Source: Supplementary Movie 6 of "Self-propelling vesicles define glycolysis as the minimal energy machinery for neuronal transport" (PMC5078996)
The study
The authors ask how the fast transport of vesicles along axons is supplied with energy, and examine the part played by glycolytic enzymes, using purified mouse brain vesicles and cultured rat cortical neurons.

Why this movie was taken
It belongs to a test of the preparatory (early) phase of glycolysis, using 2-deoxyglucose (2-DG), an inhibitor of hexokinase. Embryonic rat cortical neurons expressing BDNF-mCherry, which labels BDNF-containing vesicles, were grown in microfluidic chambers; the distal part of the microchannels, reached only by axons, was filmed live by spinning-disk confocal at 37 °C. Three panels, left to right: CTRL (control); 2-DG (25 mM, 45 min, in medium without glucose and pyruvate); Glucose (2-DG washed out, then 25 mM glucose, 30 min). Channels run vertically; signal appears dark on a light background. The paper does not say which end faces the cell bodies. Images every 0.2 s for 30 s; the printed clock runs from 0 to 29 sec. Scale bar 5 µm.

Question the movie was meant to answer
How do BDNF-mCherry vesicles move in axons under each of the three conditions, and does their movement differ between them?

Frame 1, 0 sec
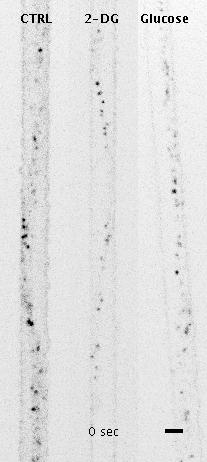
Cortical axons carry BDNF in small secretory vesicles along microtubules, with kinesin pulling cargo toward the axon tip and dynein toward the cell body. Each motor step costs roughly one ATP, so the axon must keep ATP available far from the soma. Glycolysis can make it in the cytosol or, as other work suggests, through enzymes carried on the vesicles themselves; mitochondria can make it from pyruvate. 2-DG blocks the pathway at its entrance: hexokinase phosphorylates it, spending ATP, and the product accumulates and inhibits the enzyme. Because this medium also lacks glucose and pyruvate, the mitochondria probably lose much of their fuel too, so slowed transport here would not by itself single out vesicular glycolysis. The washout tests whether any effect is reversible.

At time zero, all three conditions have BDNF-mCherry vesicles strung along the axons as separate puncta, so 45 minutes of 2-DG has not emptied the distal axons of cargo. Control axons also hold tight groups, perhaps paused or overlapping vesicles, while the 2-DG axon has a row of single puncta. These are different axons, so puncta number and brightness say little about treatment. A still cannot separate moving from stalled vesicles; at a typical 1–2 µm/s, running ones should shift by several micrometres within seconds.

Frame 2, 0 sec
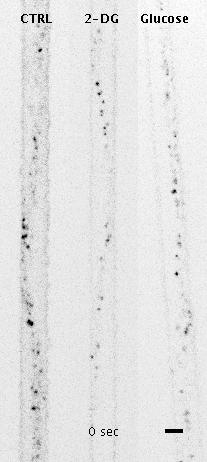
Too little time has passed for long runs, since the clock still reads 0 sec, but some control cargo already appears to be moving. In the lower part of the control axons, one BDNF vesicle lies about 1 µm from its previous place while its neighbours stay put. If it is the same vesicle, that is a fast motor-driven step along a microtubule, because diffusion would rarely carry an organelle of this size so far so soon. The tight control groups hold their positions, which supports the idea that they are paused or docked cargo.

In the 2-DG axon, every vesicle that can be matched keeps its place, changing only in faintness. That fits motors short of ATP, but control axons hold still vesicles too, so it proves nothing yet. After glucose return, a few vesicles shift by a fraction of a micrometre to about 1 µm and a faint one appears between others, a tentative hint of mobility. Direction relative to the soma is unknown.

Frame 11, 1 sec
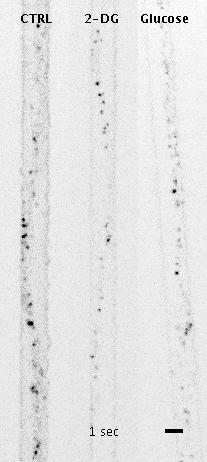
Control axons are running fast, bidirectional transport. One BDNF vesicle near the far end travels almost 7 µm in a little over a second, about 5 µm/s, and a second covers about 6 µm the same way to reach a stationary pair. A third moves nearly 6 µm in the opposite direction, so probably both kinesin and dynein are working, although which motor drives which run is unknown. The tight groups stay put beside this traffic: axons with working motors still hold parked cargo.

In the 2-DG axon, the bright vesicles keep their places while control cargo crosses micrometres, so the contrast now carries more weight. Stalling is not complete, however: one faint vesicle below the middle holds still for almost a second, then slides about 3.5 µm away from the lower end at roughly 3 µm/s, and another near the far end shifts almost 3 µm. Some motors therefore still find enough ATP to step fast.

After glucose return, the brightest vesicle barely shifts. A fainter one seems to come about 7 µm toward it, though it dims midway, and two others move about 2 µm in opposite directions. Motors are probably working again.

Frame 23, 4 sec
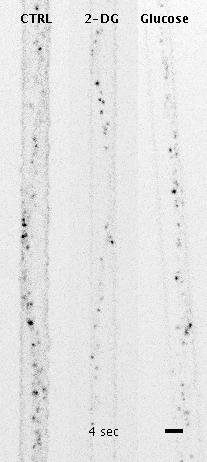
Control motors stop, restart and reverse within seconds. The BDNF vesicle that ran to the far end stays parked for about a second, then runs roughly 6 µm straight back at over 3 µm/s, so a single cargo probably carries motors of both polarities that take turns. In the lower part, another vesicle covers about 9 µm the opposite way at nearly 4 µm/s, passing a stationary group before it slows. The tight groups remain docked.

In the 2-DG axon, most vesicles hold still, but two bright ones that had seemed fixed now creep little over 1 µm. One slides along the row of puncta at roughly 0.5–1 µm/s, consistent with motors stepping slowly on residual ATP. The other moves mostly across the axon, so tethered drift or a local bend is also possible. The faint vesicle that slid earlier gains only about 1 µm more, and no new fast run appears.

After glucose return, the vesicle approaching the brightest one runs on about 8 µm at roughly 4 µm/s, as fast as control cargo, then stops abruptly; another starts to shift late, by about 1 µm. This strengthens the case for at least partial recovery, while the brightest vesicle stays parked, as some control cargo does.

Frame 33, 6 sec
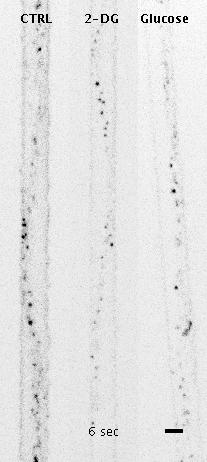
Motors clearly work again in the glucose-restored axon, and in both directions. One BDNF vesicle sits still, then runs about 4 µm, nearly all within the last second, as fast as much control cargo. A second moves nearly 3 µm the same way and slows almost to a stop. Against this flow, a fainter vesicle leaves the first one's stopping place and moves over 4 µm, and another climbs about 7 µm away from the lower end at roughly 3.5 µm/s. The brightest vesicle remains parked.

In control axons, a stationary vesicle sets off slowly, speeds up to about 2 µm/s or more and covers almost 3 µm. Nearby, overlapping puncta separate as one creeps about 1 µm in the opposite direction; some apparent groups are therefore only passing neighbours. The main docked group stays put.

In the 2-DG axon, most vesicles hold their places, but one bright vesicle creeps just under 1 µm along the axon at roughly 0.5 µm/s. Slow stepping on residual ATP remains plausible, but local axon drift is not excluded. No fast run is visible here.

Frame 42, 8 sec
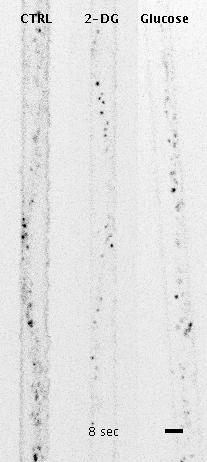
Glucose-restored axons keep moving cargo both ways, as control axons do. The bright BDNF vesicle well below the brightest one advances about 2.5 µm in two bursts separated by a brief pause, then nearly stops. A fainter vesicle travels about 3 µm in the opposite direction, accelerating until it joins puncta beside the parked brightest vesicle. Recovery therefore probably includes both kinesin- and dynein-driven transport, although their identities cannot be assigned here.

In the control axons, one vesicle runs steadily for about 5 µm at roughly 3 µm/s, without a visible pause, while the main group stays docked. Such a run needs an ATP supply that keeps pace with hundreds of motor steps per second.

In the 2-DG axon, the bright trackable vesicles move by no more than a few tenths of a micrometre, and the earlier slow creep does not continue. They stay attached or confined rather than diffusing away, consistent with energy-starved motors, though tethering would look the same. One very faint vesicle above the middle nevertheless seems to run about 6 µm toward the row at 3–4 µm/s. It is barely brighter than the background, but if real it shows that a few motors still step fast.

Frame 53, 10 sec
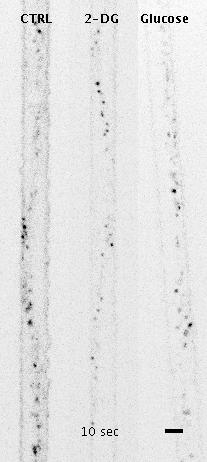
Glucose-restored axons now sustain transport as vigorous as any seen in the control. One BDNF vesicle travels about 8 µm toward the parked brightest vesicle without an obvious pause, at about 4 µm/s, before it fades among neighbouring puncta. Another waits, then accelerates and covers about 6 µm the same way. From the lower end a third runs about 9 µm in the opposite direction, and the bright vesicle that had stopped also turns back and moves almost 2 µm. Refuelled axons therefore support long runs, restarts and reversals, probably because motors again have enough ATP.

In the 2-DG axon, one vesicle in the row glides steadily for about 2 µm, near 1 µm/s, while its neighbours barely move. That weakens axon drift as the explanation and supports motor stepping on residual ATP. The very faint vesicle above the middle seems to run on for about 8 µm and stop near the row. Transport is suppressed, not abolished.

In the control axons, the main group stays docked and a bright group near the lower end shifts by nearly 2 µm. A vesicle above that group sets off late and covers almost 3 µm in little over half a second, toward the lower end.

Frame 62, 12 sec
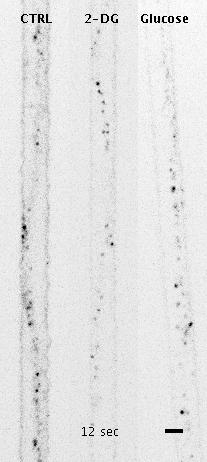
Motors in the 2-DG axon can still drive a long, fast run. A BDNF vesicle parked in the row since the start lets go and travels about 8 µm away from the brightest one in under two seconds, averaging over 4 µm/s, slipping past row neighbours that stay in place. It grows fainter while moving but can be followed step by step. That speed rivals control cargo, so some motors evidently still get enough ATP; what the 2-DG axon lacks is the number of vesicles that set off, since the others shift by about 1 µm at most.

Glucose-restored axons still move cargo fast. A faint vesicle covers about 10 µm toward the parked brightest vesicle in under two seconds, between 5 and 6 µm/s. Another, well past the brightest one, moves about 1.5 µm in the opposite direction at roughly 1 µm/s. Farther along, a bright vesicle appears over a faint stationary punctum and barely advances; it may have arrived fast or come into focus.

In the control axons, one vesicle beyond the docked groups runs about 2 µm at roughly 3 µm/s, then slows sharply. With fuel available, this braking more likely reflects motor detachment, opposing motors or an obstacle than ATP shortage.

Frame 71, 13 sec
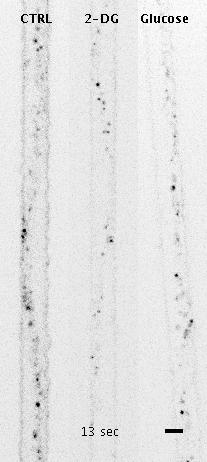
Control motors keep two neighbouring BDNF vesicles moving the same way at different speeds, so each cargo's motors, not a flow through the axon, seem to set its pace. In the lower part of the control axons, one vesicle covers nearly 4 µm at roughly 2.5 µm/s. It meets a stationary punctum midway, and the combined spot travels on, so the second vesicle has probably been set moving or was overtaken and lost from view. The vesicle behind advances about 1.5 µm. The main docked group stays put.

In the 2-DG axon, the vesicle that broke from the row runs on about 3.5 µm but slows steadily and almost stops, so a fast run here can end without visible cargo in its way. The row vesicle that had glided toward the brightest one now reverses and slides about 2 µm back; turning round within the row fits opposing motors on one cargo better than axon drift. Another bright vesicle shifts about 1 µm, and most others barely move. Scarce ATP would explain why so few runs start.

After glucose return, a bright vesicle moves almost 3 µm toward the parked brightest one, further supporting recovery.

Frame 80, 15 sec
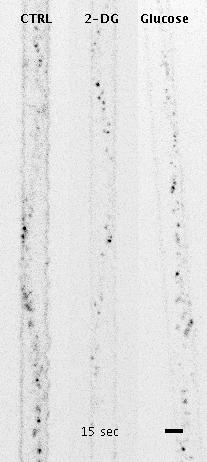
Control axons carry neighbouring BDNF vesicles at separate speeds on the same stretch. In their lower part, the combined spot splits: the brighter vesicle runs on about 4.5 µm at 2–3 µm/s, while a fainter one lags and creeps about 1 µm. The earlier merger is therefore better read as two vesicles overlapping briefly than as lasting joint movement. Near the far end another vesicle covers about 4 µm the same way, slowing midway before moving on, and a faint one ahead of it runs about 8 µm at over 4 µm/s. The main docked group stays put.

In the 2-DG axon, the bright vesicles shift by about 0.5 µm or less, and the vesicle that broke from the row stays almost where it stopped. One faint vesicle below the middle, apparently the one that slid at the start, moves almost 3 µm at about 1.5 µm/s, past a stationary neighbour. Motors here still step, but on very few vesicles at a time.

After glucose return, a vesicle near the lower end moves steadily about 3 µm toward the parked brightest one. Another ahead of it waits roughly a second, then covers a similar distance, mostly in a late burst, so refuelled motors can restart stalled cargo.

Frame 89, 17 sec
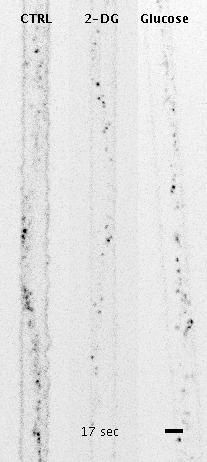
Refuelled axons keep several BDNF vesicles in sustained motion, both ways. One leaves the vicinity of the elongated cluster in the lower half of the glucose-restored axon and covers about 5 µm toward the parked brightest vesicle, at roughly 3 µm/s and without a visible pause. Near the lower end another glides about 2.5 µm the same way. In the opposite direction, a vesicle below the parked one moves almost 4 µm and joins a stationary cluster, and a bright one appears from beside that cluster, gaining about 2 µm in the last half second.

In the lower part of the control axons, two vesicles approach each other, each travelling between 3 and 4 µm, so local flow cannot explain the motion. The brightest member of the docked group shifts nearly 1 µm, so docking is not rigid. The bright group below it has faded over several seconds, either losing vesicles or leaving focus.

In the 2-DG axon, shifts reach at most about 1 µm and the brightest vesicles hold still. Even the two vesicles that had moved farthest are quiet, so runs there are separated by long pauses, as expected if energy for motors is scarce.

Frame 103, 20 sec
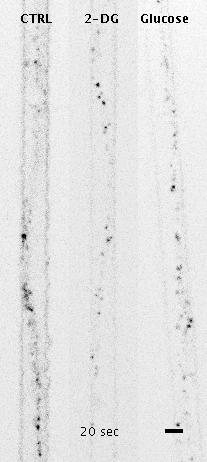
Motors in the control axons restart parked cargo and drive neighbouring vesicles at very different paces. Near the far end, a BDNF vesicle waits more than a second, moves about 3 µm, mostly in a burst near 2.5 µm/s, then nearly stops. In the lower part, a bright group creeps about 2 µm the opposite way at under 1 µm/s, while a vesicle behind it catches up, passes through and emerges ahead, covering about 5 µm. In the docked group, the brightest member shifts about 1 µm and overlaps its neighbour, then stays put.

In the glucose-restored axon, the vesicle near the lower end moves about 4 µm toward the parked brightest one, near 1.5 µm/s. Below that parked vesicle, the bright one that had just appeared keeps going the opposite way and seems to cover about 15 µm at over 5 µm/s, dimming as it passes other puncta. Bidirectional transport therefore persists.

In the 2-DG axon, bright vesicles hold within about 0.5 µm; the mobile faint one below the middle gains about 2.5 µm. The stall of most cargo persists without loss of vesicles, still consistent with too little ATP for regular runs.

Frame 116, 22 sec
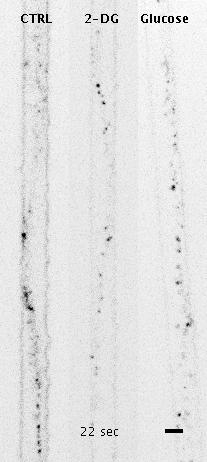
A BDNF vesicle in the 2-DG axon sets off on another fast run. The faint one below the middle, which has been advancing in steps, hovers for over a second, then moves about 4 µm away from the lower end at roughly 3 µm/s. It is dim, but its positions follow on smoothly. Its motors therefore reach control speed from time to time, as those of the vesicle that broke from the row did. Runs are rare rather than slow: most bright neighbours hold still, though one in the row creeps about 1 µm.

In the control axons, a vesicle in the lower part runs steadily for about 3.5–4 µm at roughly 1.5 µm/s, while one near the far end travels almost 5 µm the opposite way before it fades. The bright group trailing the first shifts about 1 µm and then slips back, perhaps because opposing motors compete. The main docked group stays put.

After glucose return, the vesicle near the lower end covers almost 3 µm with a pause midway, while a fainter one runs about 10 µm to meet it from the other side at over 5 µm/s. The brightest one remains parked.

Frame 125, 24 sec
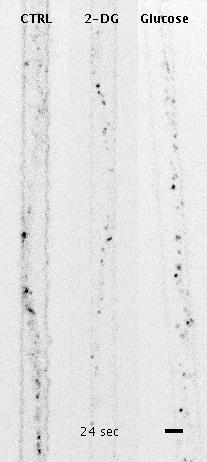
Residual motor activity in the 2-DG axon now supports a sustained run. The faint BDNF vesicle below the middle covers another 4 µm or so, averaging over 2 µm/s, without a clear stop, so its last two runs are really one. The vesicle ahead of it holds still at first, then creeps about 1 µm in the same direction. The brightest vesicles barely shift, so whatever lets this cargo keep near-control speed is not shared by its neighbours; it may have a better local ATP supply or more engaged motors.

In the lower control axons, neighbouring vesicles separate: one moves about 3 µm toward the lower end while another travels about 2.5 µm the opposite way, which again excludes simple axon drift. The main docked group stays put.

After glucose return, a bright vesicle midway between the parked brightest one and the lower end waits for part of the interval, then advances about 2 µm toward the parked one, another restart. A fainter vesicle runs over 6 µm the same way and slows close to the parked one, while two others, below it, move 3–5 µm toward the lower end.

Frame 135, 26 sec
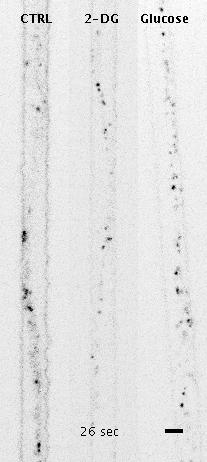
The 2-DG axon's most mobile BDNF vesicle keeps running, then halts beside other cargo. It covers about 3.5–4 µm at roughly 2 µm/s until it overlaps a nearly stationary vesicle, and the combined spot barely advances. Some motors clearly still get enough ATP for fast stepping, but the stop may reflect an obstacle as much as fuel shortage. Most other cargo there holds still.

Refuelled axons show much cargo moving toward the lower end. One vesicle overtakes a bright neighbour that is creeping the opposite way and runs about 6 µm in all; another moves about 5 µm, mostly early, then stops near a bright vesicle that creeps about 1 µm against it. Two more come into view from the far end, the leading one at about 1.5 µm/s and the one behind faster. Meeting vesicles that keep their own directions show that each cargo's own motors set its course.

In the lower control axons, one vesicle moves about 4 µm to overlap its neighbour, while another moves about 2 µm the opposite way. The docked group only spreads slightly.

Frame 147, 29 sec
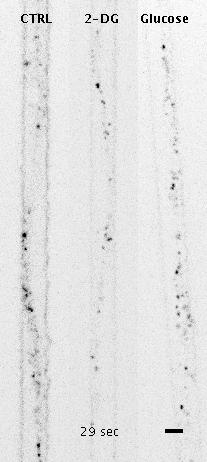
Energy-starved motors in the 2-DG axon can still resume a run. The BDNF vesicle that had overlapped a stationary one separates after about a second and goes on about 3 µm in its earlier direction at roughly 2 µm/s, leaving the other in place. Its stop was therefore a pause, not a lasting stall. A neighbour closes the last 1 µm to the brightest vesicle, but most cargo stays still.

Refuelled motors work much more widely. At the far end one vesicle covers about 10 µm at over 4 µm/s, following another. Midway, a vesicle separates from a stopped one and moves about 6 µm toward the elongated cluster, apparently passing one going the other way. Near the lower end, the vesicle that had just run there turns round and travels about 7 µm back, so one cargo can switch motors.

In the control, one vesicle runs almost 5 µm at about 2 µm/s, and the docked group releases a member about 2.5 µm.

Transport under 2-DG thus looks sparse but not abolished, and probably recovers with glucose. One field per condition cannot measure this or identify the ATP source.

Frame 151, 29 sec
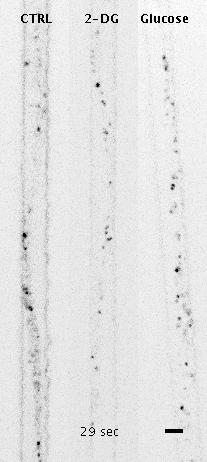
Glucose-restored motors finish the movie still running fast. At the far end, the bright BDNF vesicle covers another 3 µm in under a second, at nearly 4 µm/s, without pausing. The vesicle ahead of it travels almost as far the same way, slowing midway and then speeding up late, so each probably has its own motor team. Below the parked brightest vesicle, another moves about 1 µm the opposite way, slowing late; the parked one holds its place.

In the control axons, one vesicle beyond the docked group glides just under 1 µm, while cargo near the lower end shifts slightly the other way. The docked group stays put.

In the 2-DG axon, a faint vesicle at mid-axon also creeps almost 1 µm along the axon, while the brightest vesicle and most others stay still. Over so short a window it matches the control glide, so what sets 2-DG apart is how seldom cargo makes long runs over the whole movie. That fits motors short of ATP, with the shortage relieved by glucose.

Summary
Cortical axons move BDNF vesicles along microtubules with ATP-driven kinesin and dynein, so transport reflects how well the motors are fuelled. In control axons, vesicles were running both ways by 1 sec, often at 2–5 µm/s with pauses, restarts and reversals throughout, while a docked group near mid-field stayed in place to 29 sec, though it thinned to one main spot. In the 2-DG axon, cargo remained but mostly held still: about nine tenths of the vesicle signal was in place 2 sec later, against about three quarters in control and two thirds after glucose. A few 2-DG vesicles still ran fast. One faint vesicle slid at 1–2 sec, advanced in steps and ran again from about 21 sec, about 31 µm one way in all; another left the row at 10 sec and went about 12 µm in under 4 sec; a very faint one probably ran about 15 µm between 6 and 10 sec. After glucose return, movement both ways was evident by 6 sec, and runs of 8–15 µm were common. The likely explanation is that 2-DG starves the motors of ATP and glucose relieves this. ATP was not measured.

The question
Movement differs between conditions: frequent, fast and bidirectional in control; sparse in 2-DG, with most vesicles confined but the few runners near control speed; and again frequent and bidirectional after glucose. The difference seen here is mainly in how many vesicles move. The retained puncta in the 2-DG axon at 0, 6, 13, 22 and 29 sec show the stall, while the shifting puncta in the other two panels show traffic, best followed in the intervening frames. The movie answers the question partly: there is one field per condition, these are different axons, and dim vesicles can be lost or swapped where tracks cross. Because the 2-DG medium also lacked glucose and pyruvate, the movie cannot separate glycolytic from mitochondrial ATP, or identify vesicular enzymes. In other work, 2-DG left few APP vesicles moving even with methyl-pyruvate supplied for mitochondria (PMC10823734), which favours glycolysis.

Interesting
1. Some 2-DG vesicles ran at control-like speed among stalled neighbours (1, 10 and 22–29 sec). In other work, an ATP-dependent step of the kinesin KIF1A is half-maximal near 0.12 mM ATP (PMC7939386), while resting ATP in one type of presynaptic terminal is about 2.5–2.7 mM (PMC12415541). A moderate shortage might thus not slow motors much; run initiation may fail first, or some vesicles may have better local supply. Confidence: high that at least two ran, low on the cause. Test: measure run frequency and speed separately, with an axonal ATP sensor, across 2-DG doses.

2. Some cargo stayed parked in every condition, even with fast vesicles passing nearby. These may be docking sites, or organelles other than transport vesicles. Confidence: high for parking, low for meaning. Test: co-image synaptic, lysosomal and mitochondrial markers, and follow the sites for longer.

3. Single vesicles reversed: a control one ran out and back (0–8 sec), a refuelled one turned near the lower end (26–29 sec), and a 2-DG row vesicle shuttled slowly (8–13 sec). One cargo probably carries both kinesin and dynein. Confidence: high for the control and refuelled reversals, moderate for motors in 2-DG. Test: inhibit one motor acutely and see whether reversals disappear.

